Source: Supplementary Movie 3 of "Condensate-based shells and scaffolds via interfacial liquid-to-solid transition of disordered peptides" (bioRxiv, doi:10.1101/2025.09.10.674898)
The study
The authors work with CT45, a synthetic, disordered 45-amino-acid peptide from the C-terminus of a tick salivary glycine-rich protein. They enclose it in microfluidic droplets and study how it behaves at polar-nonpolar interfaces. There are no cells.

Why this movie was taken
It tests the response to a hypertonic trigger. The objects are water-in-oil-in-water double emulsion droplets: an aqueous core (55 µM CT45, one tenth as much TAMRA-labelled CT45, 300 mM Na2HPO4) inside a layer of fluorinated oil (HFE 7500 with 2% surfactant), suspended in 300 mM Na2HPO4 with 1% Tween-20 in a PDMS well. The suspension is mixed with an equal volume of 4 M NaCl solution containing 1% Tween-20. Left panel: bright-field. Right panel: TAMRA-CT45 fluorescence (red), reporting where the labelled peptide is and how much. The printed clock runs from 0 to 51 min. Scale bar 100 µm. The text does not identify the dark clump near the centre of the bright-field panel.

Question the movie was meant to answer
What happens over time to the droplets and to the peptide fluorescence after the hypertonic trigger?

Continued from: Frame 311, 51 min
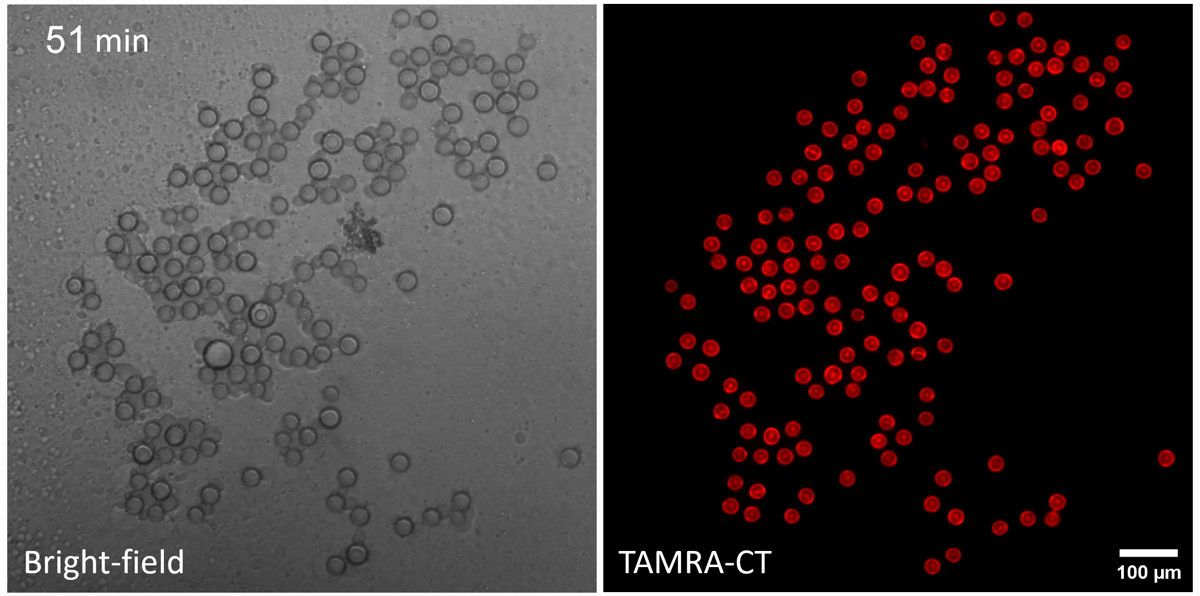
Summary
Each droplet is a cell-free osmotic compartment: an oil shell lets water pass but largely retains peptide and, presumably, phosphate. According to the authors' legend, a thin CT45 coat already lines the oil before the trigger. At 0 min the cores are swollen, about 54 µm across, and TAMRA-CT45 gives a dim, nearly even disc that cannot by itself separate coat from dissolved peptide. High salt outside then draws water out. The typical core is about 36 µm at 1 min, and by 7 min most are about 25–28 µm across. Slow cores follow by about 10 min, and a thick-shelled one by about 11 min. Peptide brightens as cores contract, because the same molecules occupy less volume. A bright rim emerges first, while cores are still shrinking, and a central spot follows in small cores. The rim fits the CT45 coat compacting and probably taking up free peptide.

From about 8 min the system is near a plateau. Through 51 min no core visibly bursts or fuses and the bath stays dark. Cores widen slowly by about 5%, and their signal fades by about 16%. Most rims and spots stay constant, but one core's rim patch travels around it and another shows a bright seam.

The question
Largely answered. After the hypertonic trigger the cores lose roughly seven- to eightfold in volume, mostly by 7 min, then stay nearly stable to 51 min. Mean TAMRA-CT45 signal per core rises nearly fivefold by 6–7 min, somewhat more than the roughly fourfold loss of projected area would give, and then declines slightly. The pattern changes from an even disc to a bright rim with a central spot in most cores. The 0, 1 and 7 min frames show the change; the 14–51 min frames show its persistence.

Shrinkage, concentration and retention are clear, within a bath displayed fully black. A rim-bright coat is supported by the authors' companion movies, in which shells given the same 4 M NaCl and then re-swollen split with a single crack. Those movies, not this one, show that the coat is solid-like. How much of the brightening is new peptide joining the coat, rather than the coat and lumen being compressed, cannot be separated here. The central spot may be peptide or optical.

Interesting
1. The rim appears before the spot, and some peptide patterns move: a patch travels around the rim of the thick-shelled core from about 11 to 48 min, and a seam turns into view in another core. This suggests a structured coat on slowly turning cores. Confidence is high for a coat, moderate for turning and low for what the central spot is. Confocal time-lapse with bleached marks, plus dye-only droplets, would test it. A related tick glycine-rich protein condenses in salt and ages toward a gel (PMC11794139).

2. Droplets dehydrate at different rates but mostly reach similar sizes. The slowest core sits inside a much larger outline, suggesting that oil thickness limits water flux. A droplet with almost no labelled peptide also contracts, from about 57 to 36 µm in outline, so osmosis needs no peptide coat. Confidence is moderate, since mixing also varies. Making droplets with set shell thicknesses, with and without CT45, would test it.

3. Cores shrink more than ideal fivefold water loss predicts, show no resolved phosphate crystals, and later widen slightly. Concentrated phosphate may be less osmotically active than assumed, and slow salt entry or bath dilution might return some water. Confidence is low, because focus drift could produce part of the widening. Measuring core diameter against salt dose with locked focus, then returning droplets to dilute medium, would separate these.

